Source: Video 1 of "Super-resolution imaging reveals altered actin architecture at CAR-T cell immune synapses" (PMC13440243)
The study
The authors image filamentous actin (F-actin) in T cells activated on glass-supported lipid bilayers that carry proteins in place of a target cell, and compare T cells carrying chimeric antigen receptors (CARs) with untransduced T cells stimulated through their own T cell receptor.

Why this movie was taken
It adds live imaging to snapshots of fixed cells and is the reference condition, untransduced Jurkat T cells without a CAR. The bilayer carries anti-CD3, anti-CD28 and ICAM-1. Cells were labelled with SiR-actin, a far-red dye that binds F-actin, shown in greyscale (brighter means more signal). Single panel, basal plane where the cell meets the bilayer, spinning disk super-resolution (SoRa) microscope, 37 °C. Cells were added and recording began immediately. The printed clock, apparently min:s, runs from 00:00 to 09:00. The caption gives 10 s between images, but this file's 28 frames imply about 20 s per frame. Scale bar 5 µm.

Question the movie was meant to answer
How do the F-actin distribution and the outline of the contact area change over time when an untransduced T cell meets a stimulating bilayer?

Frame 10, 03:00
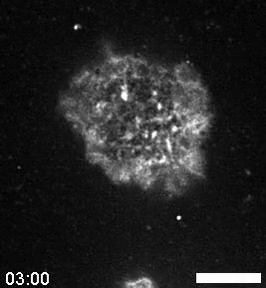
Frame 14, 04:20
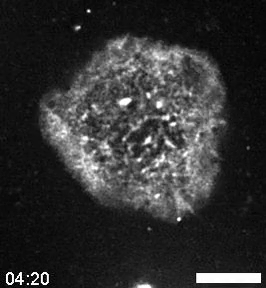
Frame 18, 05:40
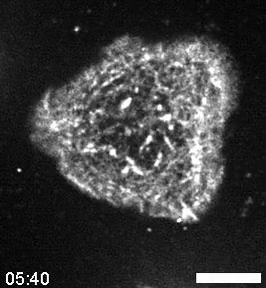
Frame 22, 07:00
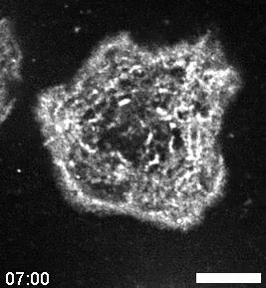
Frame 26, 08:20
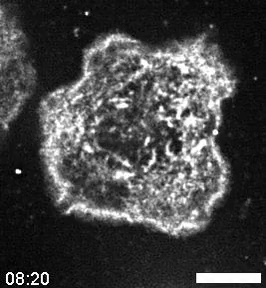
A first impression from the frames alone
Interior actin foci turn one way for minutes, then turn back, possibly together. Notes say the main focus 'turns in place', but the turning looks directional. By eye, its long axis is steep at 02:40-03:00, diagonal at 03:20, flat at 04:00 and steep in the opposite sense by 06:00. That is well over 90 degrees, counterclockwise as displayed. It then turns back clockwise to nearly flat by 08:00-08:20. The slender rod beside the clearing also tilts counterclockwise until about 04:20 and then returns to vertical by about 07:00. The shorter rod also steepens early. In other cells, formin-driven actin can form chiral swirls, so a weak torque or swirl in a nearly flow-free centre is possible (inference). A second possibility is that foci align passively with neighbouring filaments, since near 05:40-06:00 the main focus lies roughly parallel to the edge-parallel streaks beside it.

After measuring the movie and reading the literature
One actin clump turns alone, then back
In one activated T cell, one of four measured actin clumps turned by more than a right angle (about 105 to 146 degrees) and then about 53 degrees back, while the actin mesh around it hardly turned and the other clumps changed direction at other times, so there is no sign of a shared swirl.

What could not be tested comes first. There is one untransduced cell, one plane, every second time point, no inhibitor and no known camera handedness. The cause of the turning, its handedness and its repeatability are untested. The other two movies do not repeat it (0 of 2), but one has no separable foci and the other has merging, saturated clumps, so they are poor tests.

T cells touching a stimulating surface build bright actin foci in the middle of the contact. The first reader saw the brightest focus turn one way and then back, perhaps together with two rods, and suggested a weak swirl.

One of four measured structures did turn by more than a right angle. Its fitted axis moved 32 degrees clockwise, then 146 degrees counterclockwise by frame 19, then 53 degrees back by frame 25. Is it one object? After frame 11, successive images match under rotation at 0.89-0.97, better than unrelated clumps do (0.75-0.88), and they match better with the same end kept. Before frame 11 the match, 0.87, is no better than for unrelated clumps. The secure part is therefore 105 degrees one way and 53 back; the first 41-degree step could be replacement or a change of shape.

The "together" part fails. The short rod reverses at frame 12, the slender rod at 14 and the main focus at 19, and for about five frames the main focus and slender rod turn in opposite senses. Correlations of their steps are 0.39, -0.18 and -0.06; the first is a hint of partial coupling that I cannot dismiss. While the focus turns 105 degrees, the surrounding rings turn by totals of 18 (closest, noisy), 6 and 0 degrees, and the measurement recovers an imposed 20-degree turn. No swirl carries it. Alignment with neighbouring filaments fails for the large turn and is possible only for the return.

Nor is a steady torque required: random signs on the same steps reach the same range in 9% of trials. My preferred reading, an inference, is that a focus which is constantly rebuilt and tugged by a few attached filaments wanders in orientation by itself. T cell foci are known to polymerize afresh (PMC4355629). A swivelling protrusion is less likely (compare).

The source paper measures perimeter in live cells and foci only in fixed cells; it does not mention turning. Nearest known are rotating actin vortices in HeLa and mast cells. What is left as new is one elongated T cell focus turning and reversing in a non-rotating surround. The full 10-second, 20-minute recordings of the paper's eight untransduced cells would show whether it is common.

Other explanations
1) Shared chiral swirl or torque in the centre (first reader). For: main focus and slender rod both CCW over f11-14 and both CW over f20-22; r=0.39. Against: mesh beyond 14 px does not turn, short rod turns CW over f12-14, three reversal times. The decisive tests (many cells, camera handedness, formin inhibitor) cannot be run here. Likelihood 0.05.
2) Passive alignment with neighbouring filaments. For: within 15 deg of local texture over f21-25. Against: before f16 mostly 40-100 deg off a weak field (coherence 0.08-0.18), and overshoots it by 24-35 deg over f17-20. May contribute to the return only. Likelihood 0.12.
3) Replacement, or unresolved puncta exchanging brightness. For: early pairs f8-11 match no better than unrelated blobs (0.87 against 0.75-0.88); clipped pixels; Richardson-Lucy deconvolution; 230 nm resolution; only every other frame shown. Against: f11-25 pairs exceed that null and keep the same end. Likelihood 0.2, mostly for the first 41 deg.
4) Tilted protrusion swivelling about an anchored base, or a twisted actin core. For: about 1 um length; about 0.8 deg/s is of the order of filopodial tip rotation (0.4+/-0.4 deg/s free, 0.1+/-0.1 in matrix). Against: single plane, no z, no large change in projected length. Likelihood 0.07.
5) Drift, stage rotation or trapped debris: mesh stays in register, fixed speck keeps its position, focus emerges under the cell. Likelihood 0.01.

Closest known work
Nearest opened: PMC5316839 (passages): HeLa actin vortices about 500 nm across with 'some degree of rotation around their centre'. Same: small Arp2/3-scale actin structure rotating locally. Left as new here: an elongated T cell synapse focus, with turning and reversal measured against a non-rotating surround, in one focus of one cell.
PMC6405992 (passages): rotating vortices in activated mast cells; immune-cell case, different shape.
PMC4355629 (passages): WASP-dependent F-actin foci at T cell synapses; same kind of structure, no turning in the passages returned.
PMC8960877 (passages): filopodia rotate by shaft twist; 51% CCW, 9% CW, 40% unresolved; similar rate, free protrusions.
PMC6599028 (passages): invadosome-like central actin patches in B cell synapses; no rotation in the passages returned.
PMC5821895 (opened, no match on terms).
Not opened: PMC6432717 (chiral swirling in confined fibroblasts); PMC12936205 (actin waves move microclusters outward).

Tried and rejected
Shared swirl (ring registration with positive control; increment correlations). Alignment as cause of the whole course (structure tensor). Directed torque (P=0.094, inconclusive). Identity from high correlation alone: my first reading, weakened by the null in a check for f8-11 and kept only for f11-25. Identity from blunt-end width alone (10 of 11), replaced by the end-swap test (16 of 17, narrow before f11). Automatic tracker in three movies: fragments the main focus, so cannot test repetition. Angles after f25 discarded (merging).

